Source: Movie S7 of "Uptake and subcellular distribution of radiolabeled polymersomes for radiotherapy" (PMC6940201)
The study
The authors examine how cultured cells take up polymersomes, small polymer carriers meant to deliver alpha-emitting radionuclides to tumours, where the carriers go inside cells, and what alpha radiation does to the DNA of those cells.

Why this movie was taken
It belongs to the part on alpha-particle damage at later times. Human osteosarcoma U2OS cells were transiently transfected with mScarlet-t53BP1 (red), a truncated 53BP1 that gathers at DNA double-strand breaks, so clusters of signal mark damage. Cells were irradiated with alpha particles from an external source, without polymersomes, and imaged immediately afterwards, overnight (16 h), on a confocal microscope. Non-irradiated cells were also filmed; the caption does not say which condition this file shows, though irradiated seems likely. Single panel, one red channel, 32 frames; no clock is printed and the frame interval is not stated. Scale bar 20 µm.

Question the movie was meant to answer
What becomes of the cells and of their 53BP1 signal in the hours after alpha-particle irradiation?

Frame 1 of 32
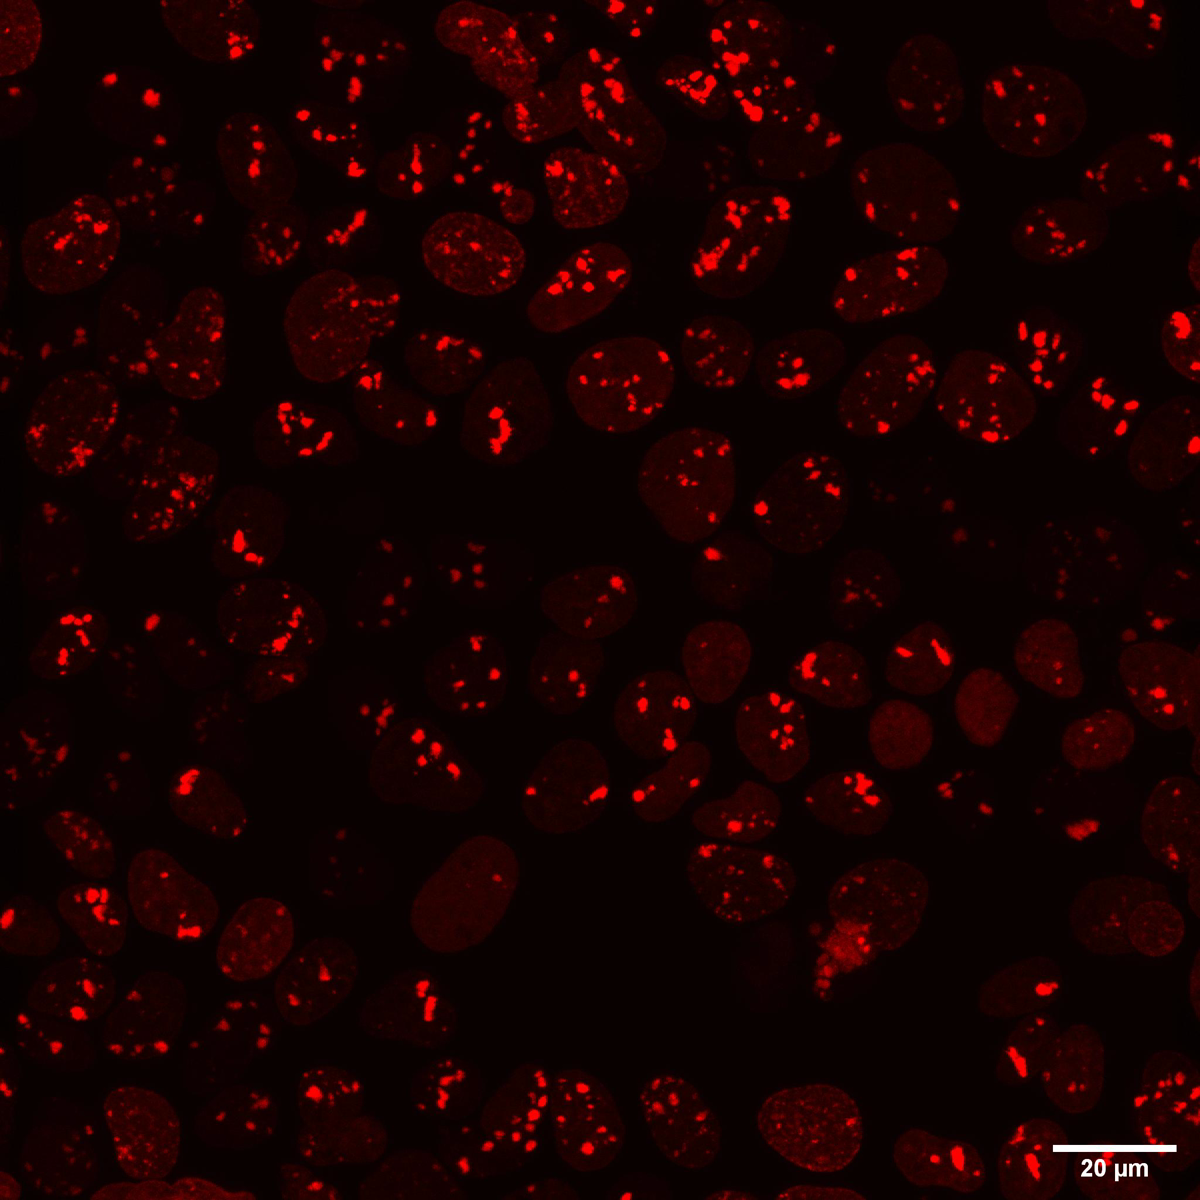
These are the nuclei of a crowded U2OS culture, seen through mScarlet-t53BP1, so cytoplasm and membranes are invisible. In other work, ATM signalling at a double-strand break marks the surrounding chromatin with γH2AX, and RNF8 and RNF168 then ubiquitinate nearby histones. 53BP1 reads that ubiquitin together with H4K20 methylation. The truncated reporter keeps this chromatin-binding ability, so it leaves the diffuse nucleoplasmic pool and gathers around breaks. An alpha particle ionises densely along a short, straight path, packing complex breaks close together that are hard to rejoin. The film asks whether these domains resolve overnight, and whether the cells divide, stall or die.

The damage response is already established: most nuclei hold several bright clusters, some fused into patches or short rows a few micrometres long, as expected where a particle crossed the nucleus. This supports the irradiated condition, since recruitment takes only minutes. A few nuclei keep an almost even reporter pool. Some may have been missed, but toward the right two neighbouring pairs are unusually bright, slightly small (about 12 µm) and closely matched in total reporter, as sister nuclei just out of mitosis would be. Others carry many fine foci, which could include replication stress or inherited damage. Nucleoplasm is often dim where clusters are large, suggesting depletion of the free pool, although transient transfection also makes expression uneven. One nucleus adjoins a fragmented, reporter-positive mass, possibly a dying cell.

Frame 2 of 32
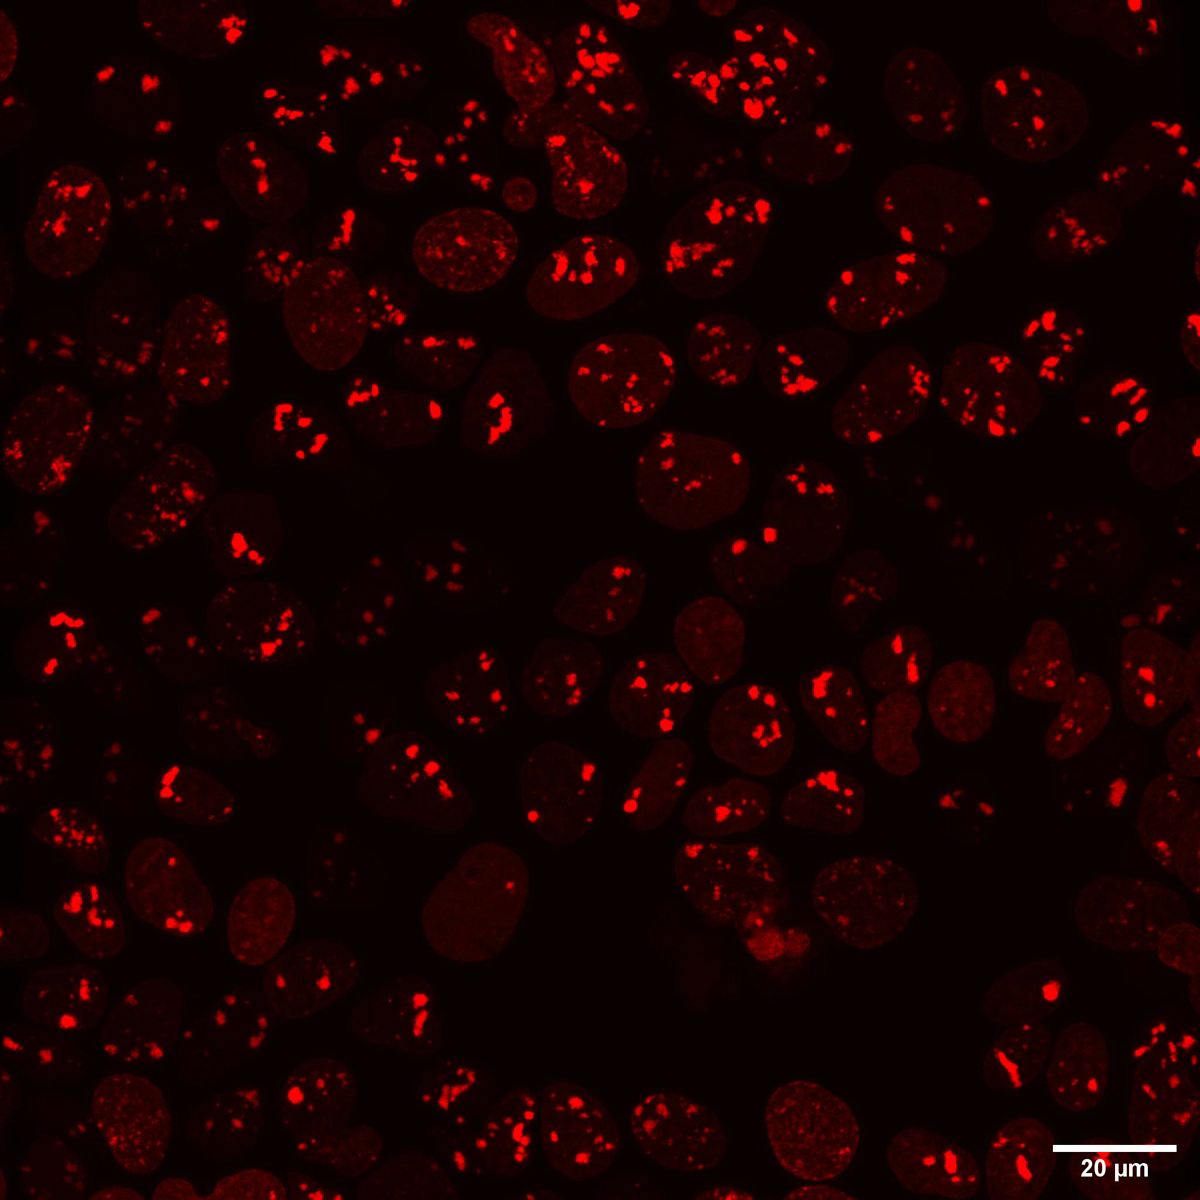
The cells are still loading reporter onto damaged chromatin over this interval, probably about half an hour if the 32 frames span the 16 h evenly. Most nuclei can be matched to themselves: their large t53BP1 clusters persist, about four in five gain focal signal (typically around 10%), and their nucleoplasm dims by a similar fraction while total reporter stays level. This is transfer from the free pool to the breaks, not clearance. Individual domains also change shape: near the lower right, one patch rounds up while a neighbouring nucleus's patch becomes a longer, thinner streak. Local chromatin movement could do this, as could the nucleus turning, which presents a track from another angle.

The cells remain motile. Nuclei shift, deform and rotate, carrying their clusters with them, and one evenly labelled nucleus becomes bean-shaped against its neighbour. That nucleus and its probable sister stay nearly even, whereas the two nuclei of the other bright pair gain small foci, so an even pool need not mean an undamaged nucleus. The fragmented mass has left its adjacent nucleus, which is intact, and now sits as compact lumps beside another. It is therefore separate, probably apoptotic remains. No division is evident.

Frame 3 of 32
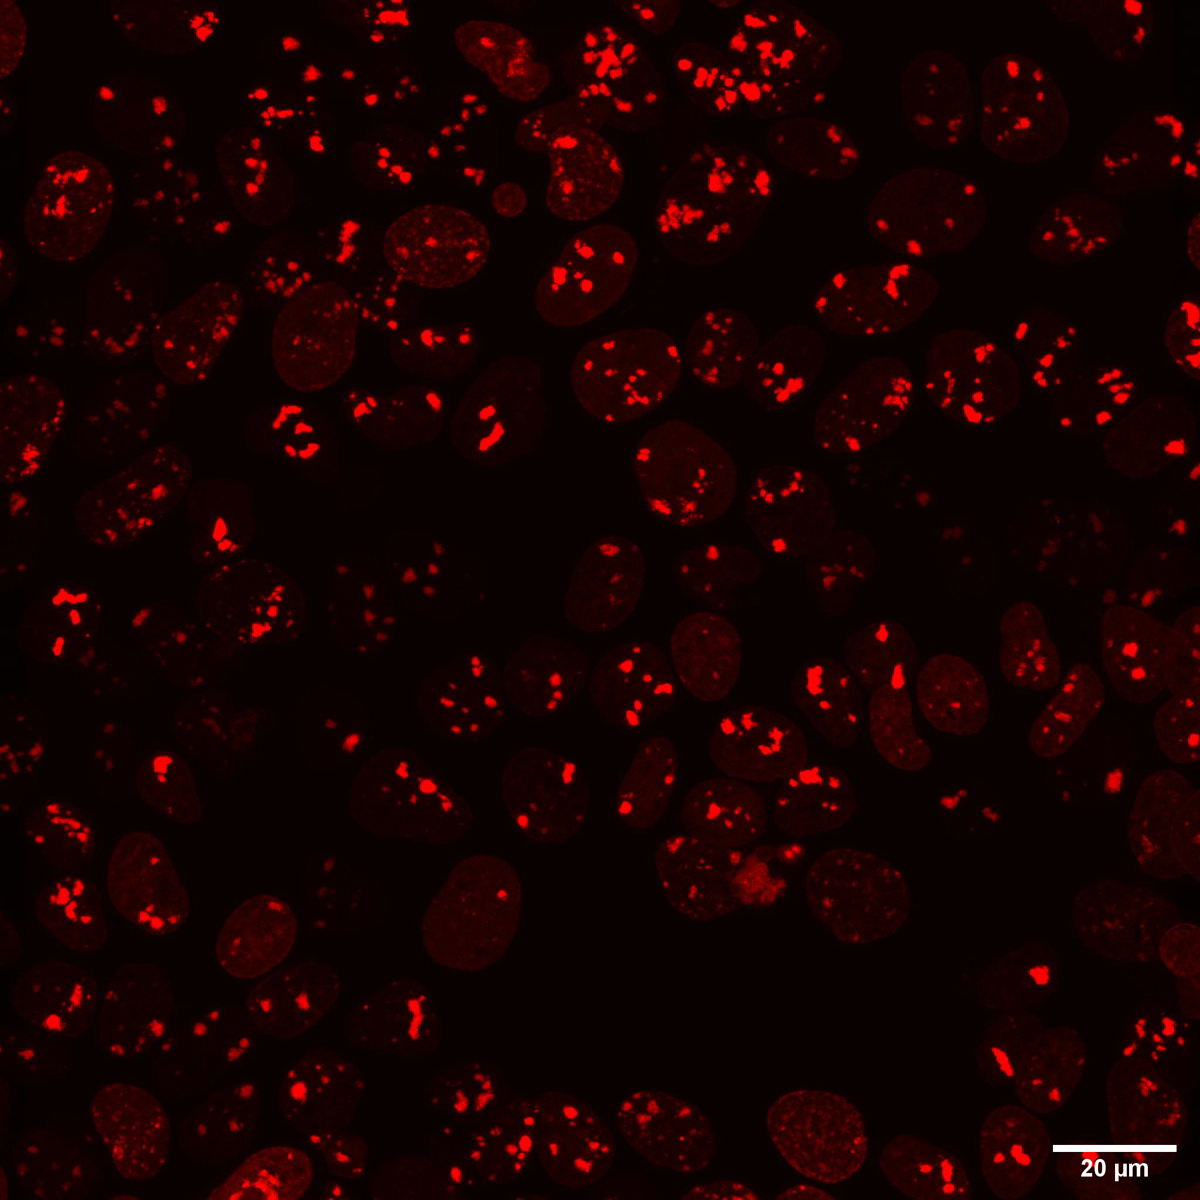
Recruitment continues: since the start of the film, nuclei have typically gained about a quarter in focal signal and lost about 15% of their nucleoplasmic t53BP1, with total reporter unchanged. The breaks therefore stay marked and draw more reporter in. In an oval nucleus in the upper right, two neighbouring domains near the envelope that were separate have come into contact as one elongated patch, while the other large foci hold their places. This fits local chromatin movement, and in other work 53BP1 domains can coalesce, but a slight tilt could also overlap them in projection. A nearby nucleus keeps its whole set of patches in almost the same arrangement, so domain mobility is limited.

Migration still reshapes the nuclei. Two that were pressed together at the right have separated, and the bean-shaped one has straightened and lengthened under its neighbour. The separated pair, nearly even at the start, now each hold several distinct foci, while the bean-shaped nucleus and its rounder companion show only a few small ones. Late marking of this kind would fit cells hit during mitosis and only now in G1. The fragmented mass persists, and no mitosis is evident.

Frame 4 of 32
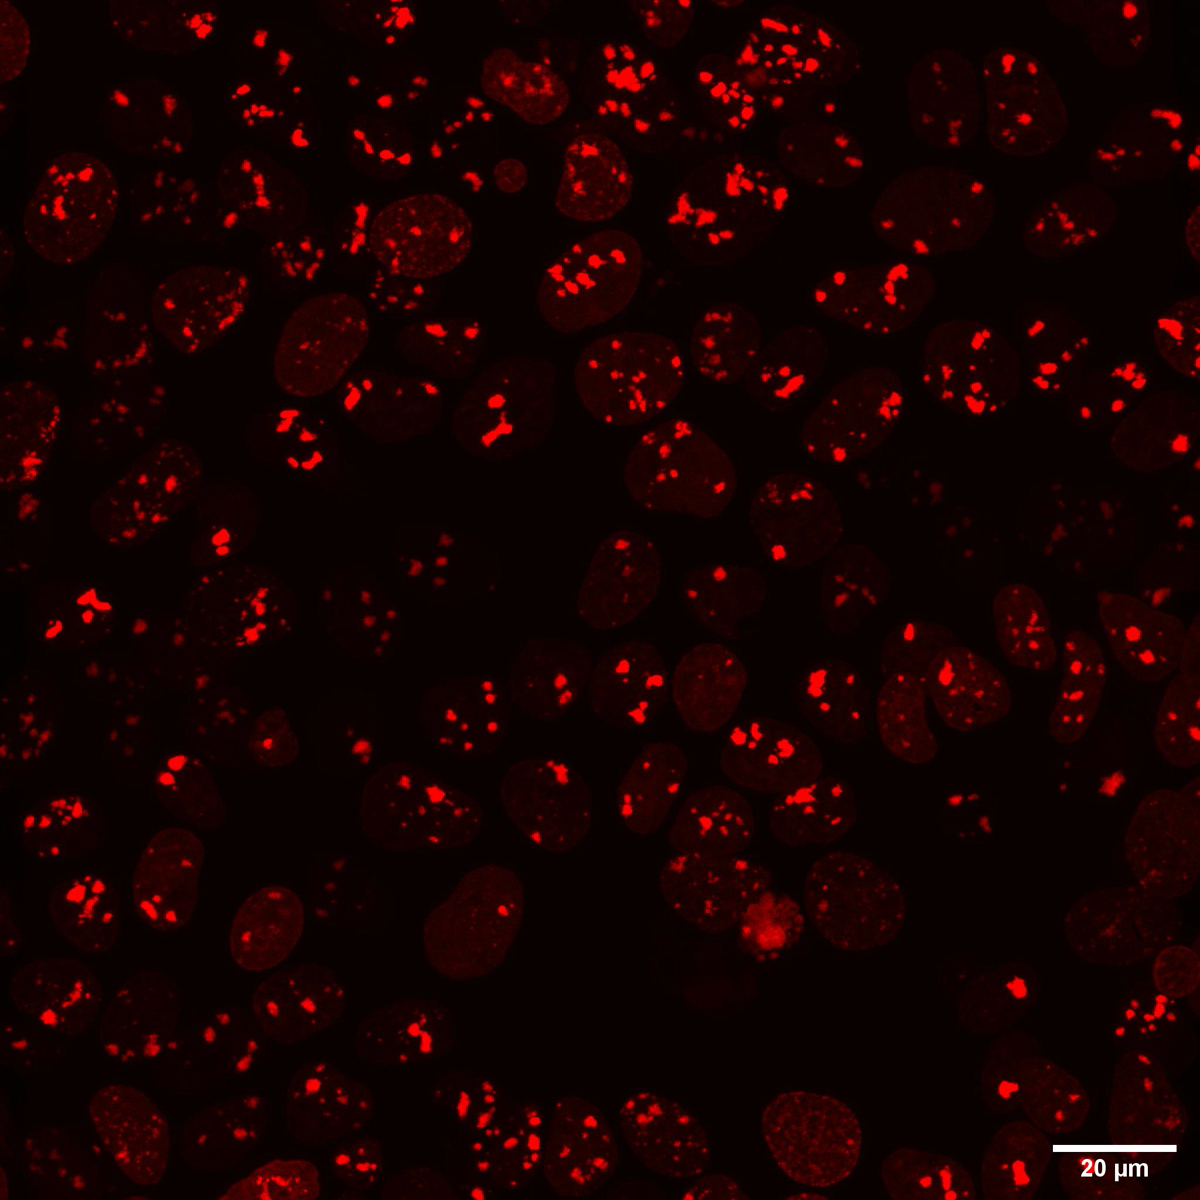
Some nuclei that began almost even are now assembling damage domains, while turning accounts for much of the change in domain shape elsewhere. In the lower right, the t53BP1 streak that had lengthened earlier is compact again. A reversible change like this fits a flat track seen from a new angle better than lasting fusion, though chromatin movement may contribute. Most other nuclei keep their large patches, with no general return of reporter to the nucleoplasm.

Beside the bean-shaped nucleus, its rounder companion now shows many more foci and a large patch at its edge. The patch probably belongs to the upper neighbour, which has slid against it and whose own patch is no longer seen at the old contact. The foci look newly assembled, because this nucleus's free pool has dropped by about a third since the start. The nearby pair that separated earlier shows the same exchange, with large domains forming as the nucleoplasm dims. Sister nuclei loading 53BP1 after a mitosis that coincided with irradiation would do this; secondary breaks are the alternative.

The fragmented mass has gathered into a rounded cluster of lumps with a bright core, still consistent with apoptotic remains. No mitosis is evident.

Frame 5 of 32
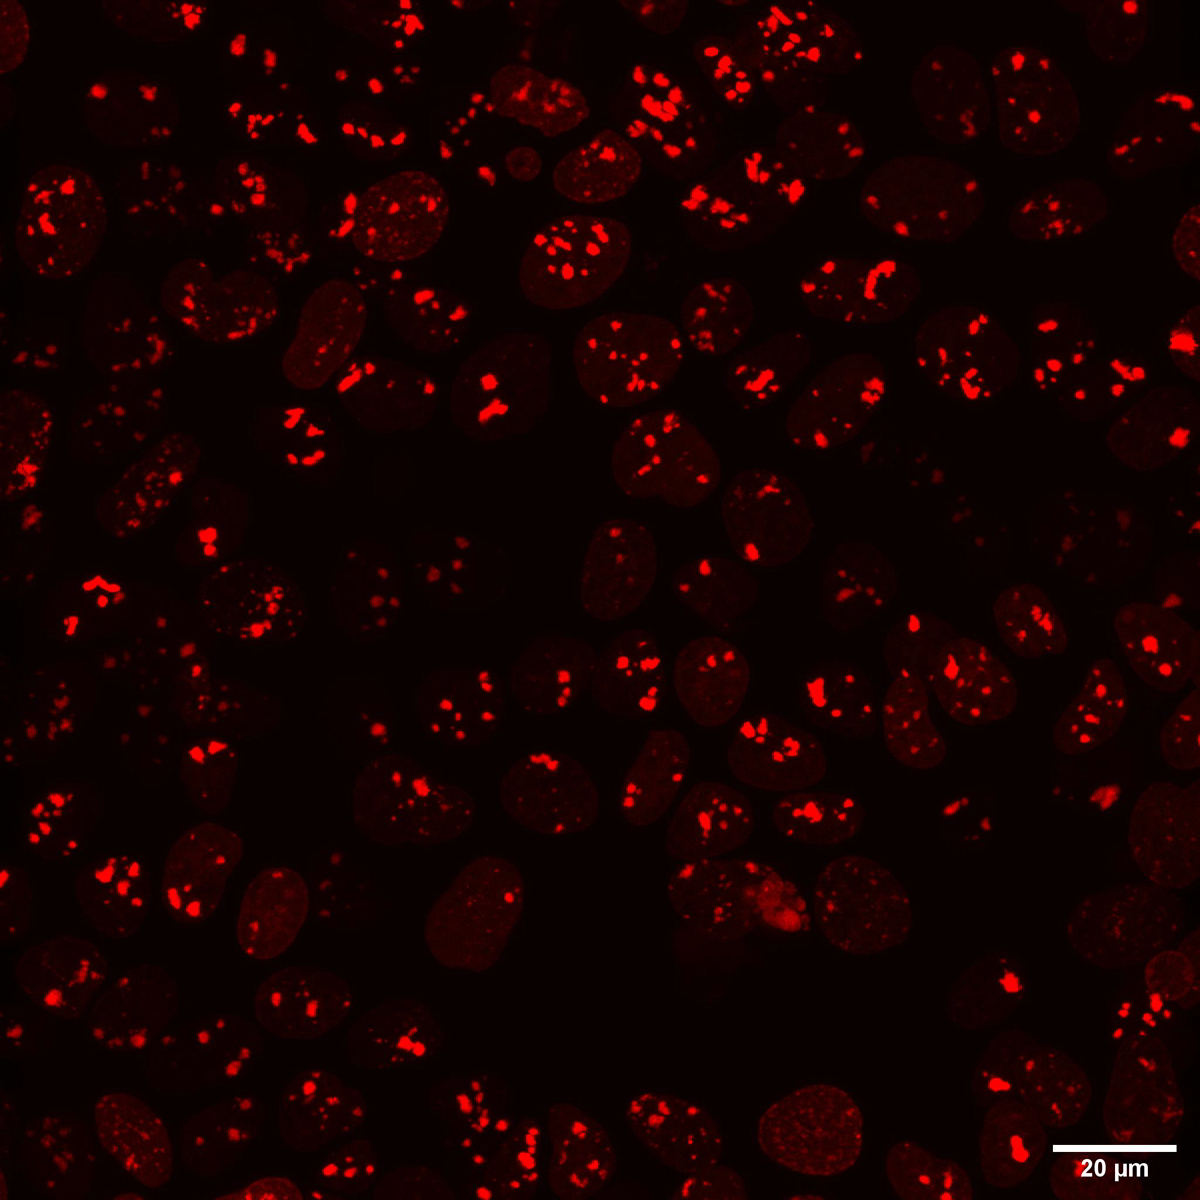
Cells that looked spared now gather reporter into foci, while heavily hit cells keep their marks. The bean-shaped nucleus and a nearly even, rounded nucleus nearer the centre of the field each show several distinct t53BP1 foci that were faint or absent before. In the bean-shaped nucleus the free pool has fallen by about a third since the start while total reporter is almost unchanged, so these foci are being assembled and are not just turning into view. Its companion and the neighbouring pair, also nearly even at first, are doing the same. A direct interphase hit should have recruited reporter within minutes. Delayed loading in matched, adjacent nuclei suggests breaks made around mitosis: in other work, mitotic kinases keep RNF8 and 53BP1 off breaks until G1 (PMC4270212). Secondary breaks from replication remain possible, particularly for the central nucleus, which has no evident sister.

In heavily marked nuclei, the domains persist as recognisable sets. One oval nucleus carries its group of about ten foci in a turned arrangement, and in another, adjoining patches now form a nearly continuous curved band, through chromatin movement or tilt. Neighbours and the cells' own movement probably deform several nuclei, one now deeply notched. The apoptotic-looking lumps have spread out again, and no mitosis is evident.

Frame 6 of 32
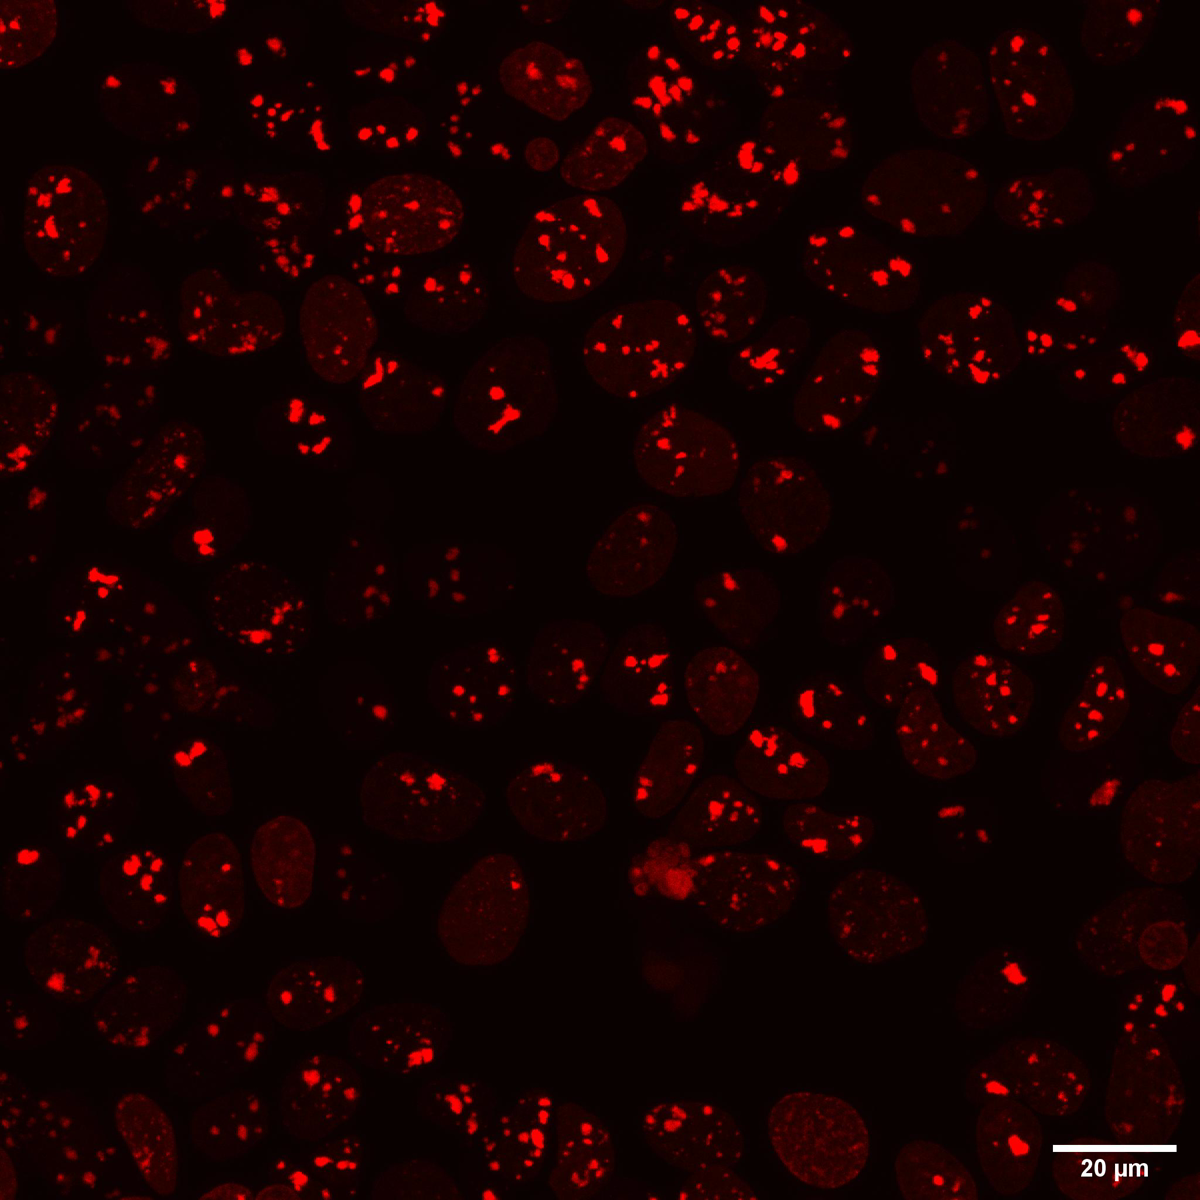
The heavily hit cells still hold their breaks unresolved, and this interval settles one ownership question. The neighbour above the bean-shaped nucleus has pulled clear of the nucleus it overlapped, taking two large t53BP1 patches with it, so the large edge patch was the neighbour's, as suspected. The uncovered nucleus nevertheless now carries about ten foci of its own, some already large, although it was even at the start. Its nucleoplasm has dimmed by about half, so it has genuinely moved its free pool onto damaged chromatin. The curved band in the upper right is again a few compact patches, so it reflected tilt or brief contact between domains, not lasting fusion.

The late foci differ in stability. The bean-shaped nucleus keeps gaining them, whereas the rounded central nucleus shows its two less distinctly. Repair could release reporter this way, but so could foci leaving the optical section.

The apoptotic-looking lumps have moved about 18 µm, from one side of an intact nucleus to the other. They are probably carried on or inside a living cell, although drift is possible. Another nucleus bends sharply as its patches turn to its lower edge. No mitosis is evident.

